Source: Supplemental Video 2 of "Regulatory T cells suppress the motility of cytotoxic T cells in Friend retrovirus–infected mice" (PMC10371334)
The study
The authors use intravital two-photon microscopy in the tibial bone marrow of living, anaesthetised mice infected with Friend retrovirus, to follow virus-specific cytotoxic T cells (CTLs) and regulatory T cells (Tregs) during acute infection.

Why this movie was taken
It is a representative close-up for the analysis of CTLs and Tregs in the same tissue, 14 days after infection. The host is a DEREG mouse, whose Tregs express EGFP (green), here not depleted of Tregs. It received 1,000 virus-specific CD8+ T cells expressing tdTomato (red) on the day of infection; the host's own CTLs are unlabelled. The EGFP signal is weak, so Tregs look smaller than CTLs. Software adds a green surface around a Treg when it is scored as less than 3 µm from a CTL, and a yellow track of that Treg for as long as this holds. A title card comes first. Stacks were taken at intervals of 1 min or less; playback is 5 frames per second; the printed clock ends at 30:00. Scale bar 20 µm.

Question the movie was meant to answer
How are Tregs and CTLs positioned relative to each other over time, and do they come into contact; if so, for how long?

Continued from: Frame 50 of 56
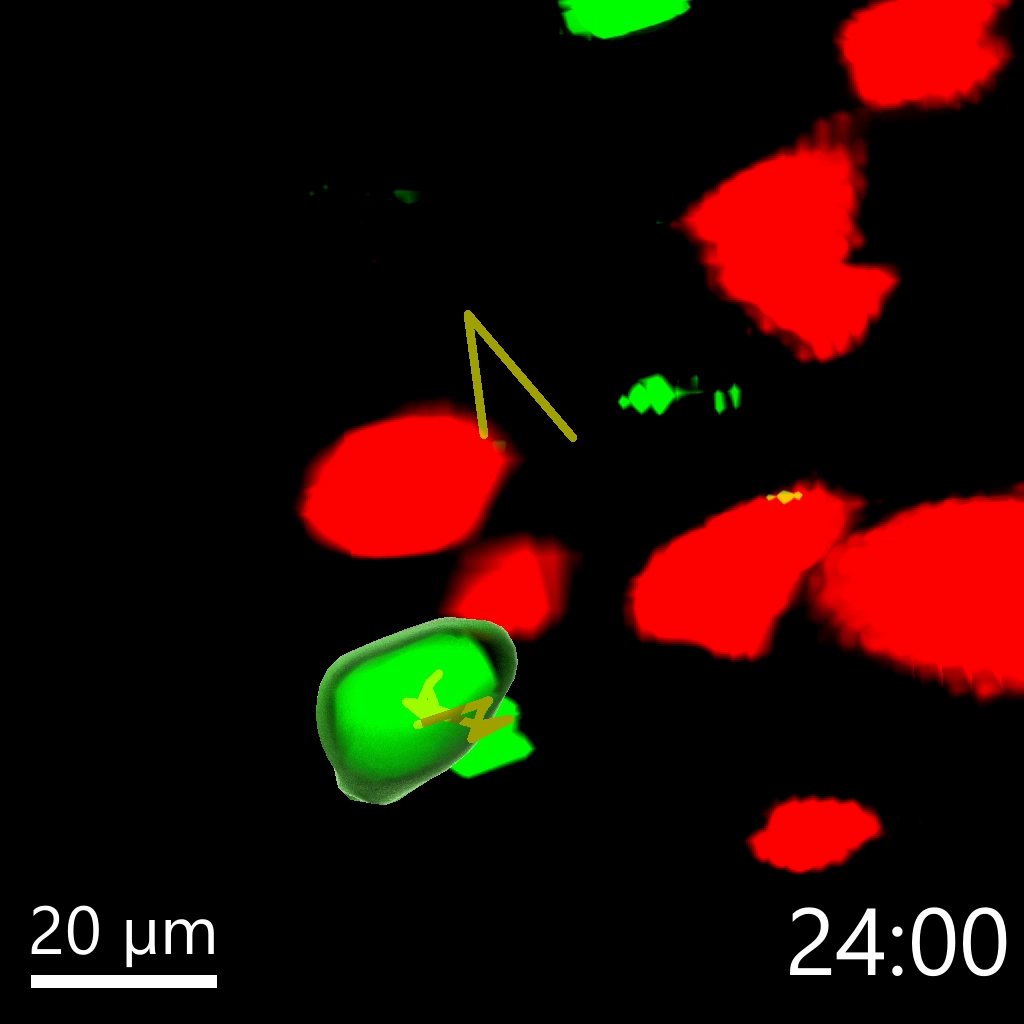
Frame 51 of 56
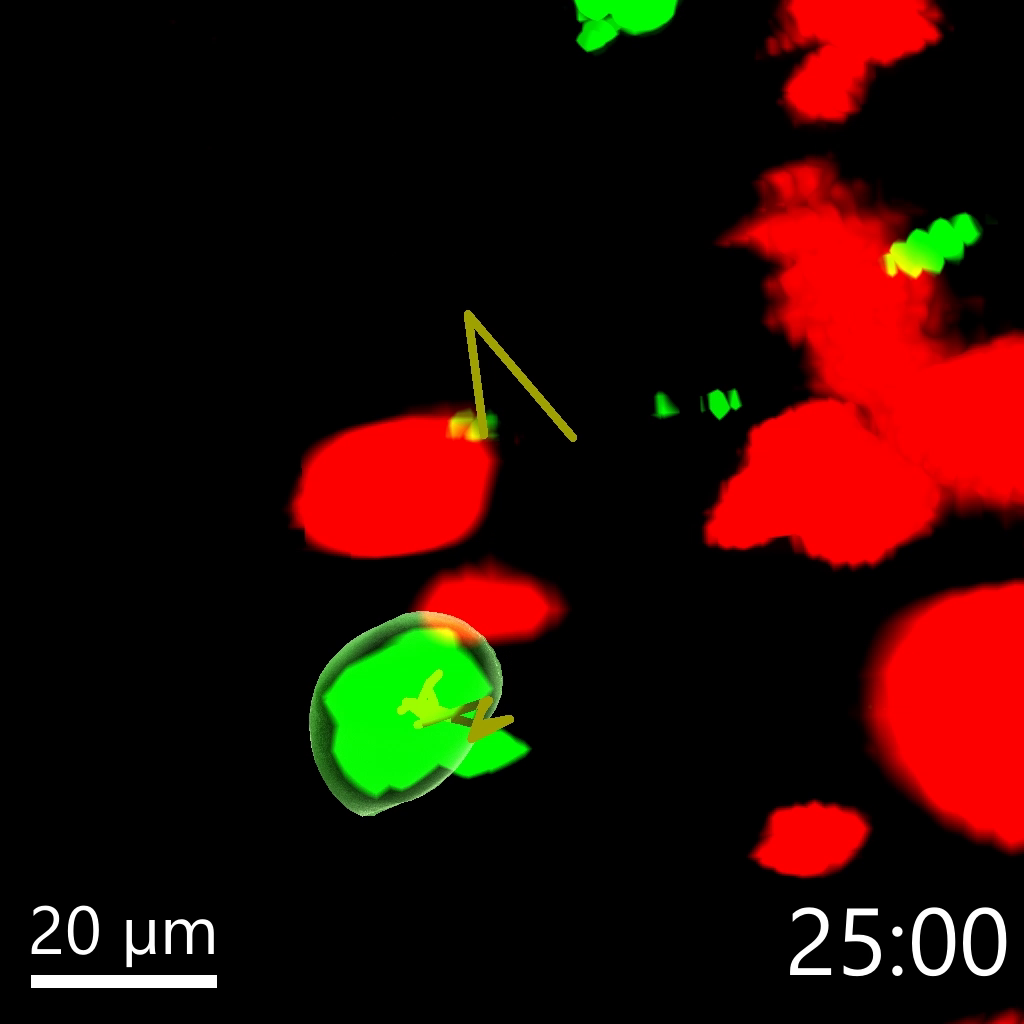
The Treg remains scored with its small CTL for a second minute after the 19:00-23:00 gap, and the pair's projected overlap returns. Now the CTL appears to do the moving: it flattens and extends by about 3 µm over the Treg's border, while the Treg stays almost in place. A T cell that reshapes without leaving is still motile, so tethering or confinement fits better than inactivity. The association spans 25 minutes with two gaps.

The CTLs farther out regroup faster. The lengthened CTL is replaced by a broader one about 14 µm farther from the pair, abutting another mass, and a large smooth-edged body appears at the field's edge. The CTL below that body barely moves, so drift cannot explain this; crawling and changing depth probably both contribute, and individual identities are uncertain.

A chain of EGFP bodies newly touches an upper CTL mass, and specks reappear on the CTL beside the pair. Neither is scored, so no further encounter is established.

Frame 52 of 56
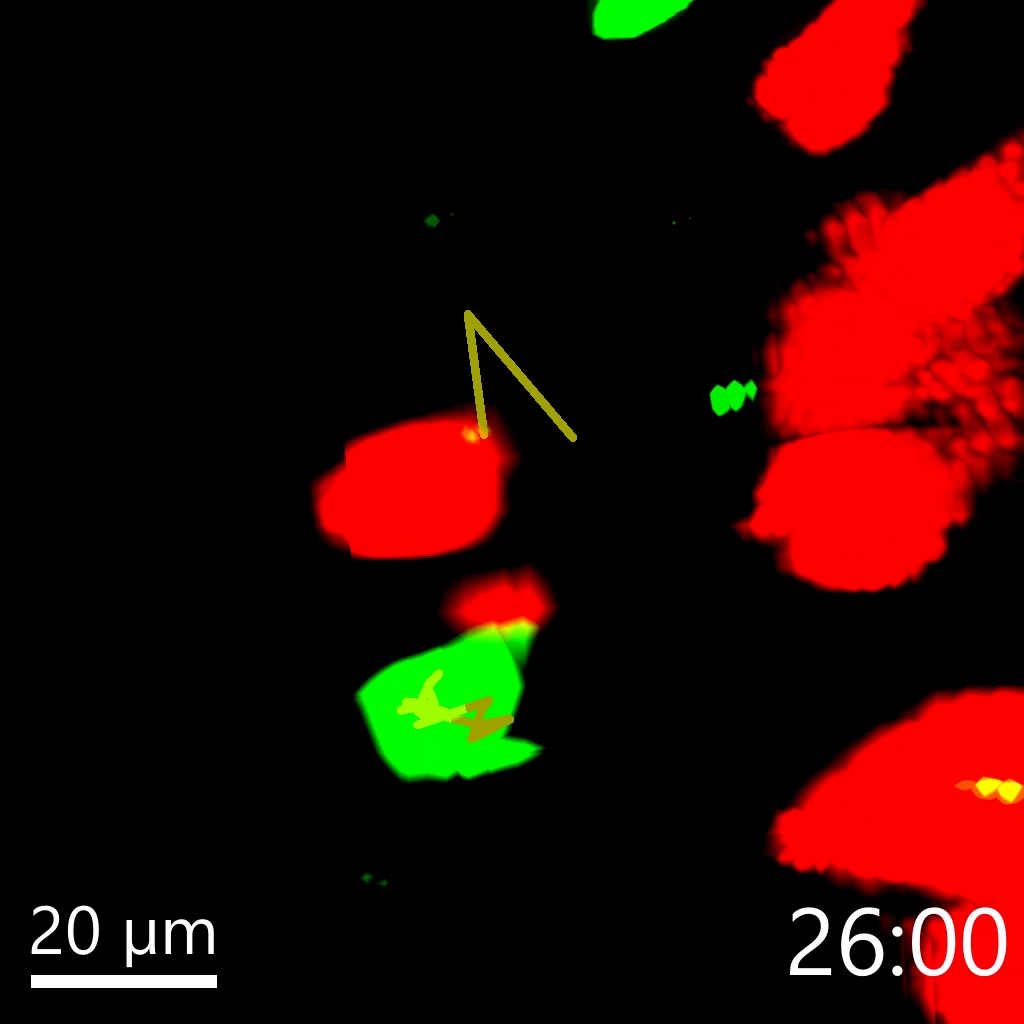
The Treg and its small CTL remain neighbours, but the confirmed closeness lapses again: scoring stops at 26:00 after two minutes, although the Treg is plainly present and still overlaps the CTL. Depth or failed segmentation explains this better than departure. The CTL shortens from about 16 to 11 µm, so its extension over the Treg was short-lived, although drift of about 2 µm accounts for over half of that end's apparent retreat. The overlap moves to the CTL's other end, where EGFP forms a narrow, dimmer projection. This could be a Treg protrusion reaching its partner or a separate dim object. The Treg shifts about 3-4 µm, but the upper CTL moves about 2 µm the same way, so much of this is drift.

At the field's edge, the large rounded CTL body becomes a wedge whose tip lies where a compact CTL sat, so that cell is probably now merged into or hidden by the mass. EGFP specks overlap the wedge, while the chain touching the upper mass is gone. None is scored, so no new encounter is established.

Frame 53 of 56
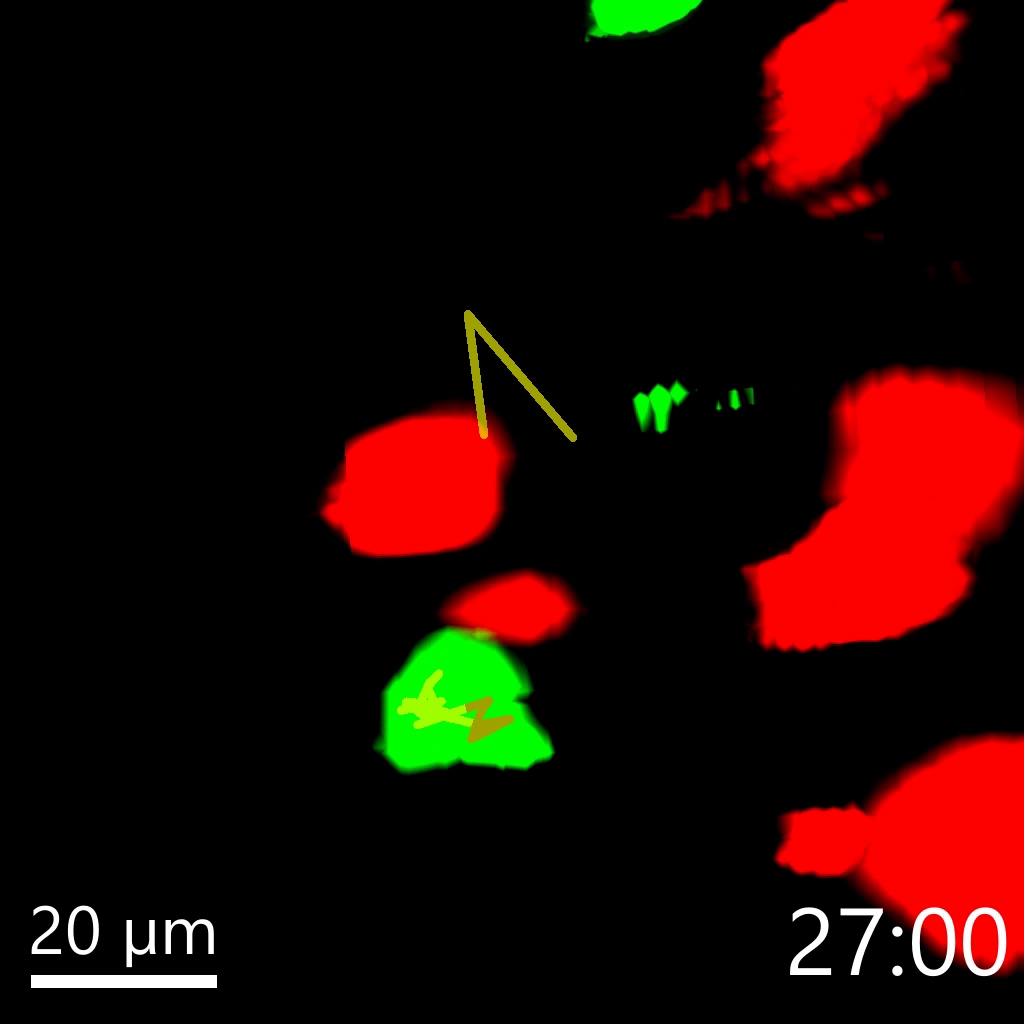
The Treg and its small CTL stay side by side as both reshape, fitting a pair held by adhesion or confined in a niche. The CTL lengthens by 2-3 µm at its end beyond the Treg, while the other end stays put. The EGFP projection that reached it at 26:00 has gone, so it was transient whether protrusion or separate object. Only a small overlap remains near the Treg's tip. Any new track segment is too small to distinguish, so renewed closeness under 3 µm is unconfirmed.

Farther out, the stacked CTLs rearrange into a bent mass with a gap above it, and the wedge rounds up, leaving a compact lobe at its former tip. That lobe supports a CTL having been merged into or hidden by the wedge. Beside the stack, EGFP dims at one spot and brightens at another about 8 µm away. Both spots have flickered in the same two places since early in the recording, so this is not a Treg crawling off; stationary dim cells or autofluorescence fit better. The CTL edge recedes from them, and no encounter is scored.

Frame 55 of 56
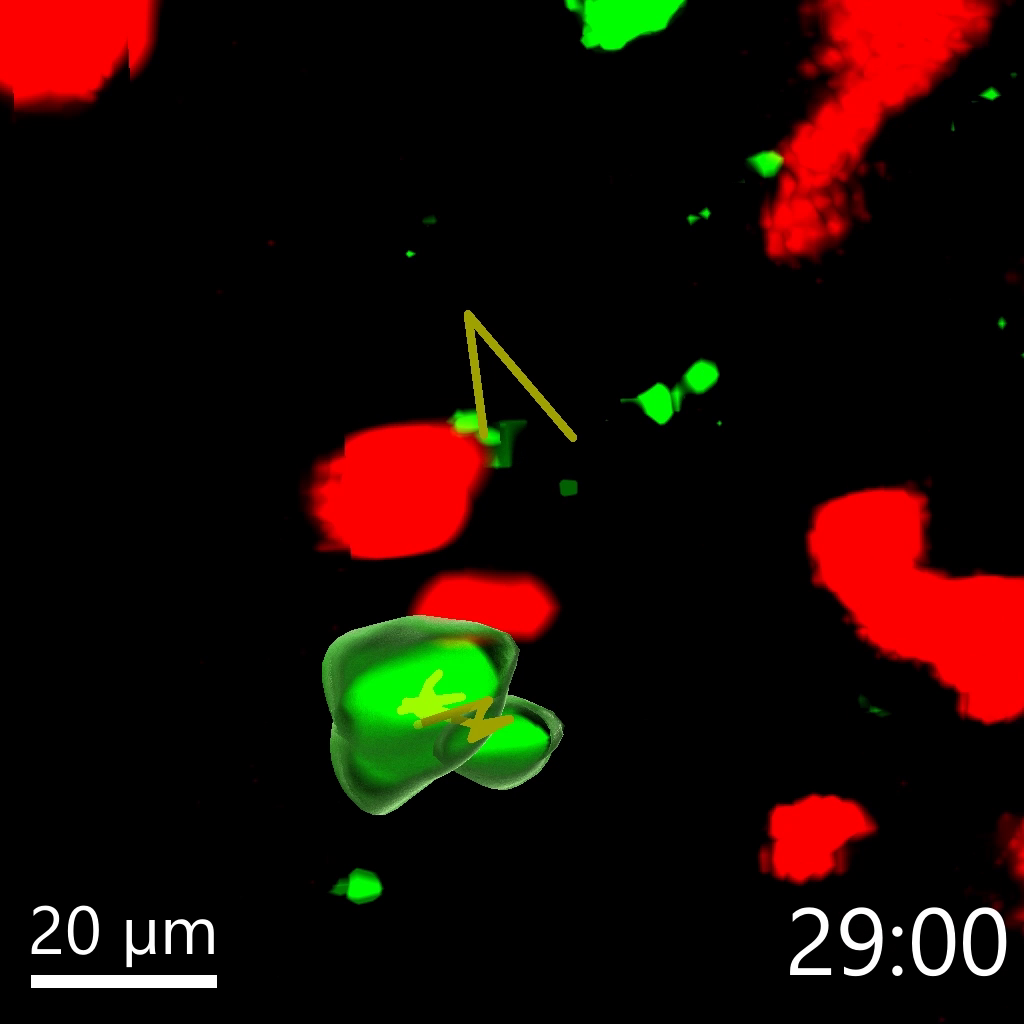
The Treg is again confirmed within 3 µm of its small CTL at 28:00 and 29:00, after the two-minute lapse, so the pair outlasts another gap in scoring. The association now spans 29 minutes with three gaps, though continuous contact is still unproven. Their overlap widens at 28:00 and narrows at 29:00. Both cells shift about 2-3 µm, but so do the upper CTL and a distant EGFP body, so most of this is drift.

The adjoining EGFP sliver lies outside the scored surface at 28:00 but has a surface of its own at 29:00. It lies about 6 µm from the small CTL in projection, so the software may count it as part of the Treg; one lobed cell remains possible, and I leaned too firmly toward two objects.

Farther out, the bent CTL mass changes shape, and the wedge vanishes by 29:00, leaving its compact lobe alone. That supports a separate CTL, although so abrupt a loss suggests changing depth. EGFP specks return beside the upper CTL, unscored.

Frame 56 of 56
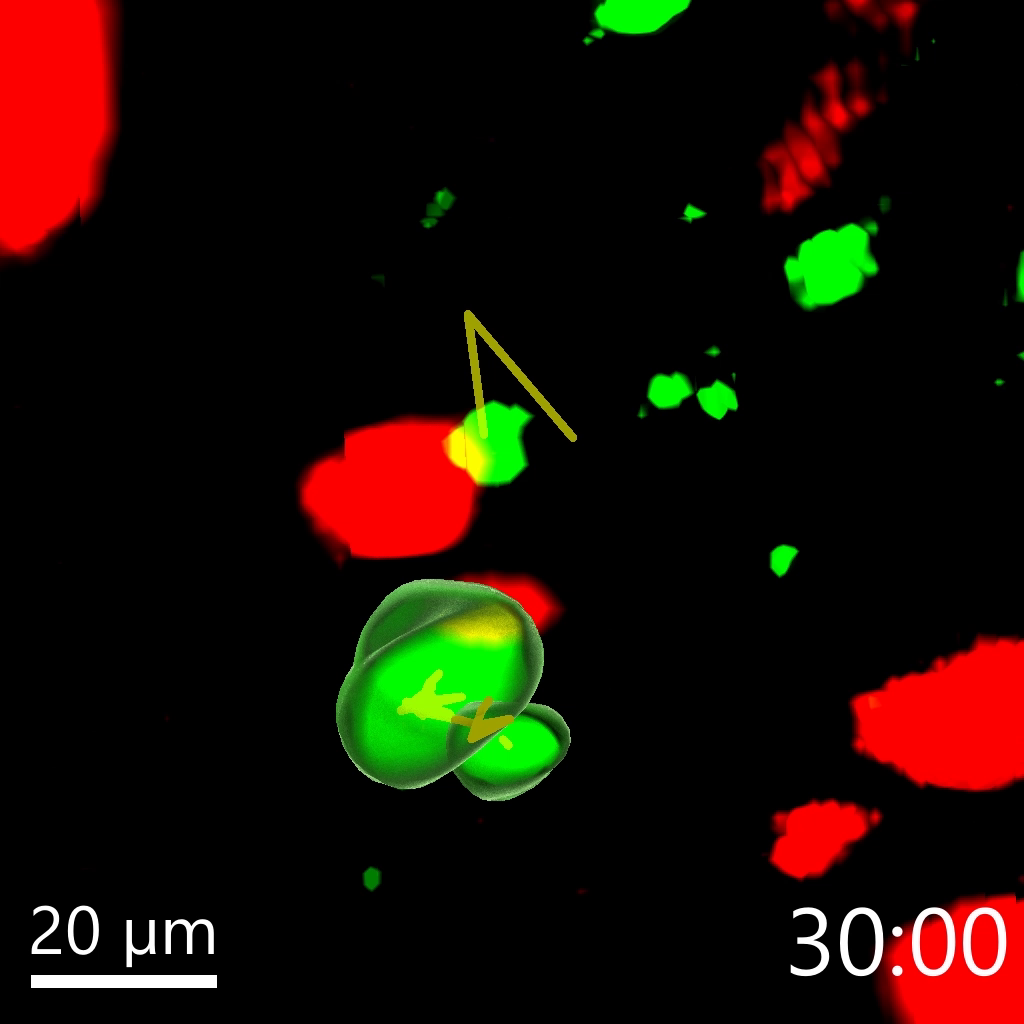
The Treg ends the recording still scored within 3 µm of its small CTL, so one association spans 30 minutes, with three gaps in scoring. It was under way at 0:00 and persists at 30:00, so its true duration is unknown. Over this minute the Treg's body shifts about 3 µm toward the CTL and their overlap widens; the CTLs beside it barely move, so drift does not explain this. A cell that reshapes without leaving fits adhesion or confinement. The adjoining EGFP sliver keeps its own surface and gains a short separate track, favouring two objects again.

On the upper CTL's flank, EGFP specks become a body roughly 8 µm across, where EGFP had recurred since 0:00 and the second encounter was tracked. A dim Treg may have lingered there, but it is unscored. The bent CTL mass becomes a wedge while its compact neighbour stays. That compact CTL has held its place all along with no lasting Treg neighbour, so a Treg beside it is not needed to keep a CTL in place.

Prolonged Treg proximity to one CTL is therefore supported; membrane contact and suppression remain unproven.

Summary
In acutely infected marrow, virus-specific CTLs search for and kill infected cells, while Tregs can restrain them through soluble signals, IL-2 consumption or membrane-bound molecules that need close range. Here one Treg already lay against a CTL cluster at 0:00 and stayed within about 10 µm of that site until 30:00. A small CTL, distinct from about 7:00-8:00, remained its neighbour. The Treg was scored within 3 µm of a CTL from 0:00 to 15:00, at 17:00-18:00, 24:00-25:00 and 28:00-30:00. At 16:00 EGFP faded in much of the field, and in the later gaps both cells were still side by side, so depth or weak EGFP explains the gaps better than departure. A second encounter, on the upper CTL, was scored only from 8:00 to 10:00; it joined a dim EGFP body present there on and off since 0:00 with a full-sized Treg that probably only passed by. Two kinds of CTL behaviour stand out: the small CTL, the upper CTL and a compact CTL farther away held their places, while others moved through, mostly along one side of the field. One large CTL mass crossed the Treg and the upper CTL between 16:00 and 19:00 at about 23 µm/min. That is very fast for a CTL, so depth changes or merged cells may contribute.

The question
Partly. Tregs and CTLs share the same micro-neighbourhoods, and proximity lasts from about two minutes to at least 30. Frames 26-41 show the first Treg scored continuously, frames 43-44, 50-51 and 54-56 show it scored again, and frames 34-36 show the brief second encounter, whose duration is unreliable because its track mixes two objects. The long association began before recording and outlasted it, so its duration is a minimum; its pairing with the small CTL is traceable for about 22 minutes. Direct contact, claimed on the title card, is compatible but not resolved: the threshold is 3 µm, and wide projected overlap went unscored in frame 45. One field cannot show how typical this is, or whether CTLs were suppressed.

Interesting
1. Three CTLs stay put while the others turn over, yet only one has an established long-lived Treg neighbour; the compact CTL stays for 30 minutes without one. CTLs may be held by infected cells or a niche, with the Treg drawn to the same place, or the Treg may hold its own partner. I am fairly sure of the pattern, unsure of the cause. Labelling dendritic cells, stroma and infected cells, blocking LFA-1 or MHC class II, and comparing arrested CTLs with and without a Treg, would help separate these.

2. One Treg-sized body per frame appears at 9:00, 10:00, 11:00 and 12:00, 24-32 µm apart, touches the upper CTL, passes the first Treg and perhaps leaves the field at 13:00. It suggests that Tregs can patrol fast as well as settle. Separate cells at different depths remain possible; confidence is moderate to low. Faster imaging with finer depth steps would test it.

3. EGFP recurs on the upper CTL's flank from 0:00 to 30:00, and two other spots flicker in fixed places beside the CTL stream. Dim Tregs may linger near particular CTLs, so encounters could be undercounted; autofluorescence is possible, especially for the fixed spots. Confidence is low. A brighter Foxp3 reporter, an EGFP-negative control and comparison with randomised cell positions would test it.

